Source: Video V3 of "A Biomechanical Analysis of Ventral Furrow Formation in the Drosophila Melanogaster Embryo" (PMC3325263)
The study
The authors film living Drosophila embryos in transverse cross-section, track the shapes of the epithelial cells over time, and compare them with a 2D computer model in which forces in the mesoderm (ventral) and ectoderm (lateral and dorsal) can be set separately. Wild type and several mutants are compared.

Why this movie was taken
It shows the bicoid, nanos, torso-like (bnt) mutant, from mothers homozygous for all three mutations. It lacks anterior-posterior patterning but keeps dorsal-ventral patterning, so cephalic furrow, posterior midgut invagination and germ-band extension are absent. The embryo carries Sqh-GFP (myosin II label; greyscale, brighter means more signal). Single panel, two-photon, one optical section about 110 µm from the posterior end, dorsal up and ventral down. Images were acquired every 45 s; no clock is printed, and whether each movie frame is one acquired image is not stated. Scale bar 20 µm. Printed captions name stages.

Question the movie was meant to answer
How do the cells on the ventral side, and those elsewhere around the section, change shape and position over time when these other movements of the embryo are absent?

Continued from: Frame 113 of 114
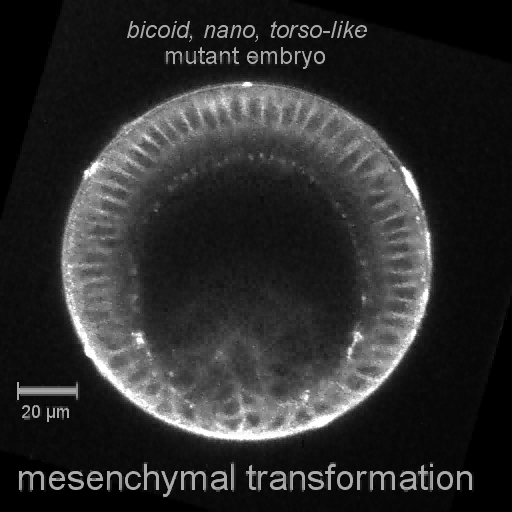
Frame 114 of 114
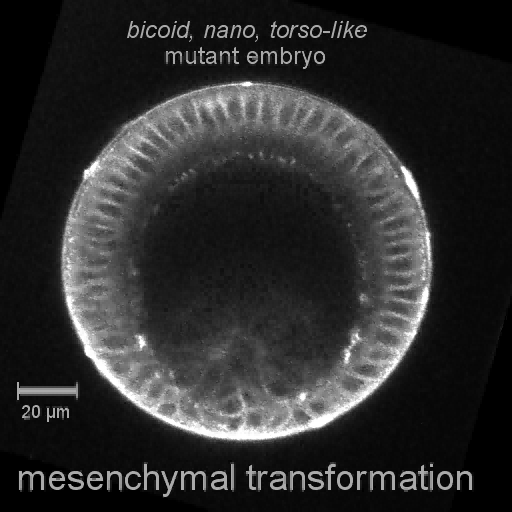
The ventral ectoderm keeps closing in over the internalised mesoderm, but little else changes in this single step. The myosin remnants at the ectodermal cell bases shift about 1 µm toward the ventral midline on both sides, which fits continued ventral movement of the layer better than drift of the embryo. Nearer the surface, the lateral nuclear row moves measurably on one flank only, so the step is small and uneven. Dorsal cells stay near 24 µm, so any further thinning is too small to see.

The mesoderm remains a faint, loosely arranged mass with no lumen, and a short midline seam persists. The rounded cell profile beside the seam was already present one frame earlier and is now only more sharply bounded by Sqh-GFP on its ventral side. It could belong to a cell losing its epithelial shape or preparing to divide, as mesoderm cells do after invagination in other work, but a small change of optical plane would look the same.

The caption's mesenchymal transformation is therefore supported by loss of the tube's order; individual cell separation and spreading are not visible before the movie ends.

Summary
The embryo first builds cells, then folds its mesoderm. Times assume one 45 s image per frame, which is unconfirmed. From 0 to 41 min (frames 1-56), Sqh-GFP condenses from diffuse cytoplasm into furrow canals, then into a linked myosin front that begins passing the nuclei. By about 57 min (frame 77), fast ingression has made cells roughly 20 µm tall ventrally and 15 µm dorsally. Around 52-63 min (frames 70-85), ventral cells lose basal myosin first; a brightening seen then is shared by the whole section. From about 65 min (frames 87-89), the layer beneath the ventral surface brightens more than elsewhere, nuclei move inward and bases bulge. Midline cells reach about 32 µm by 70 min (frame 94), then shorten as the furrow closes by about 79 min (frame 106). Ectoderm slides ventrally during closure and continues through the last 6 min, while the mesoderm loses its lumen and radial order. Known Dorsal-Twist-Snail signalling probably directs the apical myosin, whose tension, together with basal relaxation, could drive folding. Neither gene activity nor force is measured here.

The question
Ventral cells lengthen as their apices probably constrict, then shorten as they sink, close into a tube and become a loose internal mass (frames 89-114). Ventrolateral cells tilt and stretch toward the midline, then regain a more regular row. Lateral cells hold a height near 22-23 µm, within 1-3 µm, but from about frame 97 they move ventrally by some 15 µm. Dorsal cells grow to about 29 µm during furrowing, then shorten to 24 µm as the dorsal sheet widens by about a fifth. The sequence in this section is clear, so internalisation here does not require the missing movements, in agreement with other work on bnt embryos, which also reports a delay (PMC4846315). One section of one embryo cannot show movement along the body, apical widths are unresolved and the internal mesoderm is faint.

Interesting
1. The ventral cellularisation front leads, then stalls near 21 µm while the dorsal front catches up (frames 56-82). Dorsal-ventral genes may tune membrane growth. I am confident of the lead, less of its cause. Front tracking in dorsalised and ventralised embryos with a membrane marker would test this.

2. Ventral basal myosin is already broken up by frames 84-85, before a distinctly ventral apical band appears (frames 87-89) and while the bases are still near 21 µm. In the study's wild-type movie, the apical band brightens while ventral basal myosin is still continuous. The order may reflect the mutant, or only the embryo or optical plane. Basal loss itself matters: optogenetically restoring basal myosin blocks invagination (PMC6276876). Several bnt and wild-type embryos, imaged without saturation, would test the order.

3. The dorsal sheet starts widening as the flanks turn ventrally (about frames 97-100), slightly before dorsal cells begin to shorten (about frames 103-106). Wild-type dorsal cells also peak in height near closure, then thin as the flanks move ventrally. This favours passive stretch, but does not exclude active flattening. Blocking furrowing in bnt embryos, or cutting lateral ectoderm, would show whether thinning depends on ventral pull.

